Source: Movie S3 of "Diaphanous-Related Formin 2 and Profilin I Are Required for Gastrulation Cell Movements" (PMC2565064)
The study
The authors inject one-cell zebrafish embryos with morpholinos to knock down the formin zdia2, or with a standard control morpholino, and examine cell behaviour in the living gastrula.

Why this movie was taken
To see the cell membranes more clearly than in the earlier DIC recordings. Embryos received GFP-GAP43 mRNA (green, membrane-associated) together with a morpholino and were filmed by confocal microscopy between 50% epiboly and shield stage. The caption does not state the treatment; from the movie order this is probably the control morpholino, but that is unsure. Single green panel showing the marginal deep cells of the blastoderm, with the vegetal pole towards the top. Scale bar 50 µm. A clock is printed at top right (h:min:s); the first file frame reads 7 min 51.6 s and the last usable one 7 min 35.9 s, so the first may be out of sequence. The frame interval is not stated.

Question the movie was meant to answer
How do the outlines and positions of the marginal deep cells behave over time at this stage?

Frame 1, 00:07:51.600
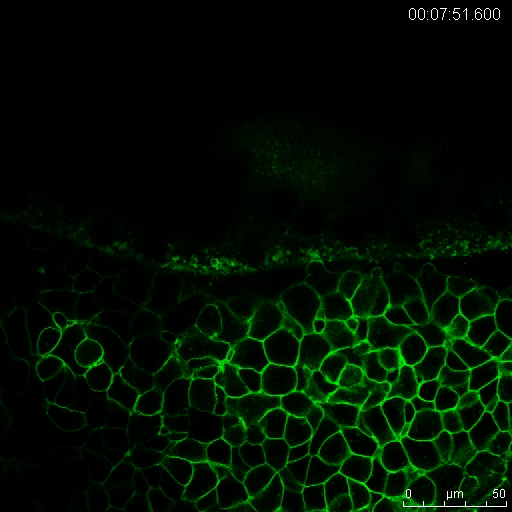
These are deep cells at the margin of a zebrafish blastoderm in early gastrulation, when epiboly carries the cell sheet over the yolk toward the vegetal pole and marginal cells begin to internalise as mesendoderm. In other work, deep cells move by remodelling contacts with neighbours and extending actin-based protrusions or blebs, blisters of membrane pushed out by cytoplasmic pressure. Formins such as zdia2 build unbranched actin filaments from profilin-bound actin, so losing zdia2 could impair protrusion and rearrangement. This embryo is probably the control, showing normal behaviour for comparison.

GFP-GAP43 marks the membranes, and here the deep cells are closely packed, mostly polygonal and about 10–20 µm across, sharing contacts on most sides. At the vegetal front, several cells bulge a rounded, thin-walled cap into the dark gap ahead of them, consistent with blebs, though one frame cannot show whether they grow or retract. Small rings about 5 µm wide between cells are probably bleb or cell-tip cross-sections. Beyond the gap lies a punctate band, perhaps vesicles in the yolk syncytial layer or at the enveloping-layer edge. The dimmer cells on one flank may simply lie outside the focal plane. Because the clock may be out of sequence, this frame gives a state, not a starting point.

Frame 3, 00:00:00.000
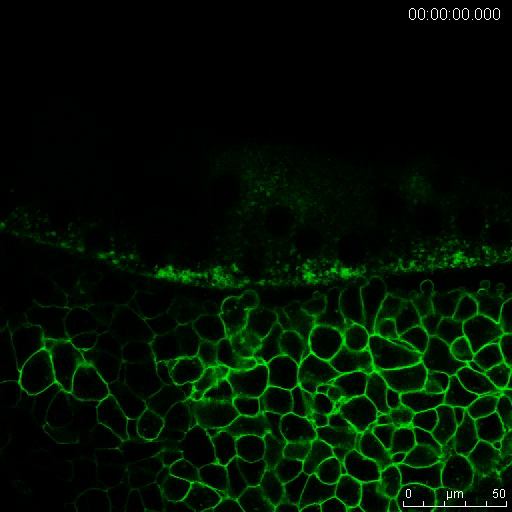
Recording really begins here: the clock reads zero, so the earlier frame is almost certainly from the end of the sequence, and the two should be compared in reverse as roughly eight minutes of cell behaviour. At this true start the deep cells are already active at their free edge. Several carry round, thin-walled knobs about 5–7 µm wide, one on a narrow neck, which strengthens the bleb reading: pressure probably pushes out membrane where it has detached from the actin cortex. Two adjacent front cells instead stretch toward the yolk with rounded ends, still sharing a long lateral contact.

Farther back, the cells remain tightly packed. On the dimmer flank, two large, smooth-walled cells about 17–23 µm long lie close together, where the later frame shows smaller paired profiles; division in between would fit, but so would a change of focal plane.

Between the two states the deep cells shift about 10–12 µm vegetally and the punctate band only about 5–8 µm. That is consistent with slow epiboly in which deep cells close on the band, but embryo drift is not excluded.

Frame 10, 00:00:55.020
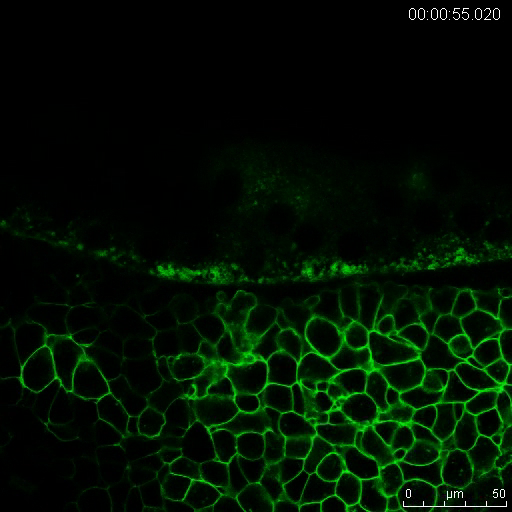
The marginal deep cells are blebbing and withdrawing within tens of seconds, while their packed neighbours keep their contacts. The narrow-necked knob at the vegetal edge broadened at its neck, sank toward its cell over about half a minute, and was gone by about three-quarters of a minute. Beside it, a new knob appeared within eight seconds, reached about 7 µm, and was withdrawn by about 40 seconds; farther along, another enlarged and then shrank. This cycle supports blebbing: in other cells, actin reassembles under the detached membrane and myosin pulls it back. Tilting out of the optical section could account for some losses.

The two elongated front cells lose their clear rounded tips but keep their long shared contact. In the irregular front cluster, the bulging cell narrows and a new small knob appears beside it late in the interval, so protrusion continues elsewhere.

Behind the margin, most cells can be matched one to one. Some, including the large rounded cell, change outline slightly, but neighbour exchange is evidently slower than blebbing. The cells move vegetally together by about 1.5 µm and the punctate band by about 1 µm, so epiboly cannot be separated from drift.

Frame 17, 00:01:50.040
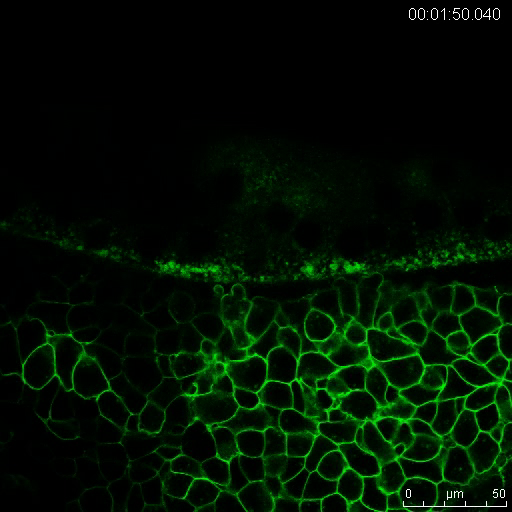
The marginal deep cells keep renewing protrusions at the free edge while their contacts behind it largely hold. In the irregular front cluster, the bulging cell first swells into a broad, smooth dome, which subsides. By the end, two separate knobs about 5 µm wide stand there, the second appearing within about eight seconds. That speed favours pressure-driven blebbing, and the repeated local outgrowth suggests a still weakly attached cortex. Farther along the margin, a small cap appears, broadens and flattens within about half a minute.

The two elongated cells push rounded tips back into the gap. One tip persists and broadens for tens of seconds, so it may be a longer-lived protrusion rather than another brief bleb.

Behind them, the large rounded cell's profile shrinks from roughly 18 to 14 µm, probably because it moves or tilts through the optical section. The whole sheet goes on shifting vegetally, by about 1.8 µm near the front and 1 µm in the rearmost cells. The difference hints that the tissue stretches slightly along the direction of epiboly as it advances, although tilt remains possible.

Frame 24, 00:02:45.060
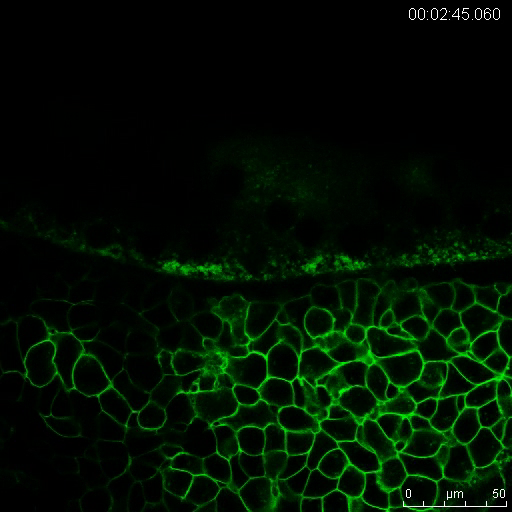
The marginal deep cells resolve one round of protrusions and start another, without giving up their contacts. In the irregular front cluster, the two knobs change shape within eight seconds, then merge into a broad, lobed cap that flattens over about half a minute. It leaves a ragged, signal-filled end, which suggests membrane folding as the cortex re-forms and contracts beneath it, although a grazing optical section would look similar.

The better-extended of the two elongated cells first broadens into a dome, then flattens by about 2 µm. Its slower course supports a longer-lived protrusion, but does not show whether actin or pressure drives it. On one side a neighbour rounds out into the gap and stays there; on the other, a small knob rises and fades.

Behind them, most neighbours remain matched, and the large rounded cell stays near 14 µm. On the dimmer flank, one of the two large oval cells begins to indent on one side in the last seconds, while still about 13 µm across. This could be the start of a cleavage furrow or pressure from a neighbour. The cells advance vegetally by another 1.5–2 µm, the same pace as before, whether or not a given edge cell is blebbing.

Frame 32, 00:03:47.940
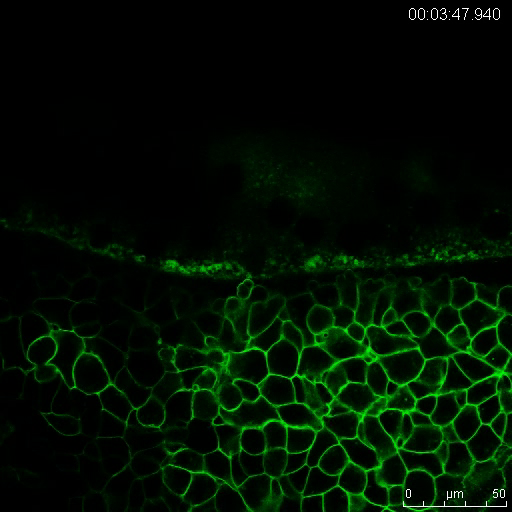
Two deep cells divide during this minute, while the free edge goes on blebbing. On the dimmer flank, the indented oval cell pinches in from both sides, its waist narrowing from about 13 to 6 µm, and becomes two rounded profiles joined by a narrow neck. Just behind the irregular front cluster, a broad cell about 22 µm wide notches and is split by a new GFP-GAP43 boundary into two profiles of about 11–13 µm. Paired lobes of similar size and a steadily closing waist are what an actomyosin cleavage ring produces in other cells, though no nuclear or myosin marker confirms it here.

In the front cluster, the ragged dome changes little for about 40 seconds. Then, within some 16 seconds, it sends out a chain of thin-walled rings, one about 7 µm wide with smaller ones at its tip, reaching the punctate band. The stepwise rings suggest new blebs budding from a still weakly attached bleb membrane; touching the band does not show adhesion to it. Farther along, a smaller bleb appears within eight seconds, then shrinks.

The other packed cells keep their neighbours and advance by about 1.4 µm, slightly more than the band, so the sheet moves steadily through both divisions and blebs.

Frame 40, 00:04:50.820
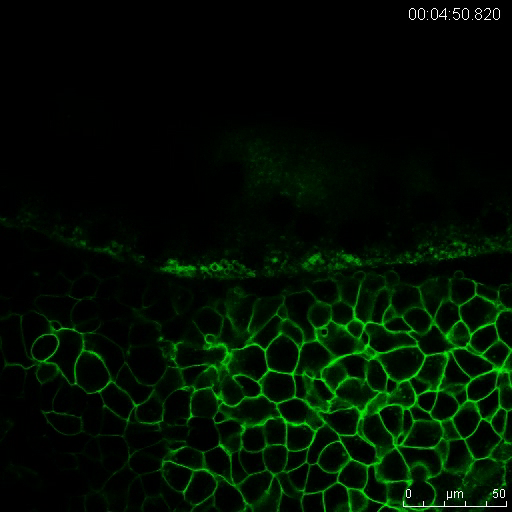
The marginal deep cells withdraw the protrusion that had reached the yolk side, so touching the punctate band did not anchor it there. In the irregular front cluster, the chain of rings collapses within about 24 seconds. A new knob about 5 µm wide rises at the same site roughly 16 seconds later, then sinks, leaving small remnants. This repeated regrowth suggests a cortex that is locally weak there and is resealed only briefly.

In the elongated pair, one partner swells within tens of seconds into a broad cap about 10 µm wide, then partly subsides. Smaller knobs come and go along the margin, at differing moments, so each cell probably times its own blebbing.

Both newly formed pairs persist. On the dimmer flank the neck closes to a short contact and the lower daughter becomes more angular as it fits against its neighbours; behind the front cluster the two halves stay apart on either side of their new boundary. That permanence is expected of daughter cells and not of brief blebs. Ring-shaped profiles are clear in the punctate band; in other embryos, yolk membrane taken up ahead of the blastoderm collects as vesicles in the external yolk syncytial layer (PMC8585776), so the band is probably that layer.

The packed cells mostly keep their neighbours and advance vegetally by another 1–1.7 µm.

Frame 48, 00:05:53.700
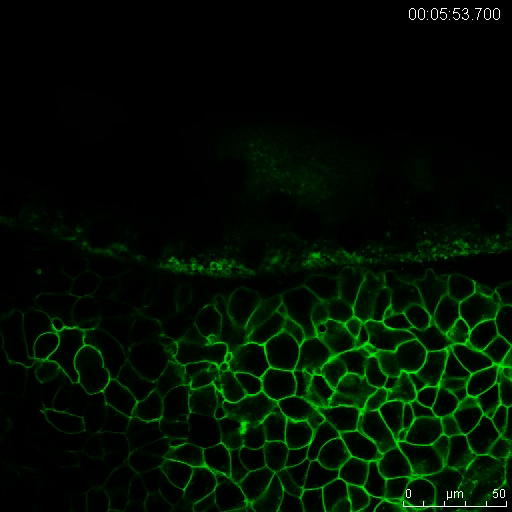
Two more deep cells appear to enter cytokinesis while the front keeps cycling blebs. Inside the sheet, one large oval cell notches on one side about half a minute into the interval, then on the opposite side, and rounds out toward one end. On the dimmer flank, the neighbour of the earlier dividing cell becomes waisted in the last 16 seconds, narrowing from about 14 to 12.5 µm. Indentations on facing sides, placed between two rounded lobes, favour cleavage furrows over pressure-driven bulging, although neither cell is yet partitioned and no nuclear marker is present.

In the irregular front cluster, a round bleb about 9 µm wide stands out within 24 seconds, then shrinks over the following seconds. By the end, a cell beside that site carries a smooth dome about 14 µm wide. Farther along the margin, paired thin-walled rings replace one another within tens of seconds and give way to small uneven peaks, probably retracting blebs. Inside the sheet, a ragged bright junction resolves into two rings a few micrometres wide, suggesting that blebs also push into spaces between cells. A compact bright membrane patch, perhaps folded or grazed, appears at one contact.

Most neighbours are retained, and the cells advance vegetally by another 1–1.7 µm.

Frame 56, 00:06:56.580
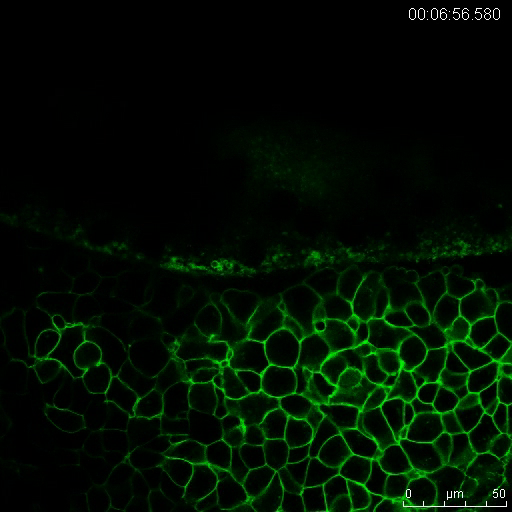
Two deep cells complete the outward steps of cytokinesis. On the dimmer flank, the waist closes over about a minute, from about 12.5 to 6 µm, and by the end two rounded profiles of similar size, each about 13 µm, share a short contact. That is almost the same pace as its neighbour's division three minutes before. Inside the sheet, the notched oval cell gains a continuous GFP-GAP43 boundary about half a minute in, separating a round profile of about 13 µm from a smaller lobe. A waist that closes steadily between matched lobes favours an actomyosin ring over a bleb. Formins assemble ring actin in other cells, but nothing here reports the ring, and this does not show that zdia2 acts in it.

Nearby, a signal-filled disc about 10 µm wide gradually emerges within one cell's outline, probably a rounded cell cap or bleb grazed by the optical section. The compact membrane patch thins beside a small rounded profile, consistent with unfolding.

At the margin, small knobs and caps appear within seconds, and one front cell's broad tip comes up against the punctate band early on. The sheet advances by about 1.1–1.4 µm and the band by less, so deep cells are closing on it while most neighbours stay matched.

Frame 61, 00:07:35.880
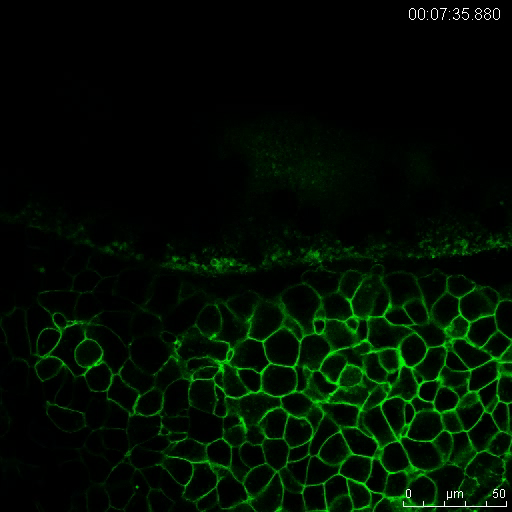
The marginal deep cells are still blebbing at the free edge, and the sheet behind them holds together. A thin-walled bleb at the outer end of a cell–cell contact, already budding at the start, swells to about 5 µm within eight seconds, then shrinks, and is gone about 24 seconds into the interval. Such brevity fits pressure-driven outgrowth and cortical recovery. Nearer the irregular front cluster, another small knob rises at the end.

Between packed cells, one small round profile lengthens into an oval and another narrow oval appears, probably interstitial blebs or cell tips entering the section. The grazed disc gains a sharper rim and loses some central signal, as expected if a rounded cap is moving farther through the focal plane.

On the dimmer flank, the two rounded daughters stay separate, and the membrane signal along their short contact becomes continuous, as expected after a completed division. Most cells keep their neighbours. In these 39 seconds the sheet moves vegetally by only about 0.5–0.9 µm, in keeping with its slow earlier pace. Local membrane activity thus far outpaces tissue movement; without a confirmed treatment, zdia2's role remains open.

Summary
Marginal deep cells combine fast activity at the free edge with slow, steady movement of the packed tissue behind it, and some of them divide. GFP-GAP43 shows thin-walled knobs, probably pressure-driven blebs, swelling and retracting within about 8–60 seconds from the clock's zero onward. The irregular front cluster repeated this most. Its chain of blebs reached the punctate yolk-side band at 3:48 and collapsed within about 24 seconds. By 7:36 the edge there was smoother, but other cells had fresh caps at 7:52, the true last frame.

Behind the edge, most cells kept their neighbours. Four cells went through what is very probably cytokinesis: two between about 2:40 and 3:50, and two between about 5:20 and 7:00. On the flank, each waist narrowed from about 13 to 6 µm in roughly a minute.

Deep cells moved vegetally at a steady 1–2 µm per minute, about 9–12 µm in all. The band moved about 5–8 µm, so the cells closed on it. Diffuse signal on the yolk side moved about 9 µm, so much of the motion is shared by the whole view: epiboly of all layers, drift or tilt could each contribute.

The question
The movie answers the question mostly. Outlines at the free edge change within seconds (3:48, then its loss by 4:12; 7:04, then its loss by 7:20), whereas packed cells deform and mostly keep their neighbours over minutes, except where a division inserts a new boundary. Positions shift together toward the vegetal pole at a nearly constant pace, slightly faster at the front than at the rear; this pace does not follow individual blebs. Some profiles appear, shrink or vanish, and one optical plane cannot separate movement through depth from shape change. I saw no clear internalisation. In other embryos, blebbing at the lateral margin accompanies mesendoderm ingression (PMC12273642), but this movie does not show that link. Epiboly cannot be cleanly separated from embryo drift. The treatment is unconfirmed, so this movie alone says nothing about what zdia2 does.

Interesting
First, blebbing recurs in the same front cluster until about 6 minutes. Those cells may have locally weak membrane–cortex attachment, or may simply meet less resistance at the gap. I am fairly sure of the recurrence, unsure of the cause. In zebrafish prechordal plate cells, weakening this attachment raises the share of blebs among protrusions (PMC2994655). Imaging F-actin, myosin and ezrin with GAP43, then increasing ezrin activity, would test it.

Second, two large flank cells that lie close together at zero divide about three minutes apart, and two other cells divide within the same two windows. The pairing in time could mean partly synchronous cycles, though four cells are too few to tell. Division could loosen the packed tissue locally. Histone and myosin markers in z-stacks would confirm the divisions, and blocking mitosis would test whether neighbour exchange falls.

Third, a small ring between cells, tiny at 3:48, is about 5 µm wide at 7:36. It outlasts edge blebs, so it could be a fluid pocket, a cell tip or a stabilised bleb. Its identity is uncertain. Extracellular dextran, mosaic membrane labelling and z-stacks would distinguish these.

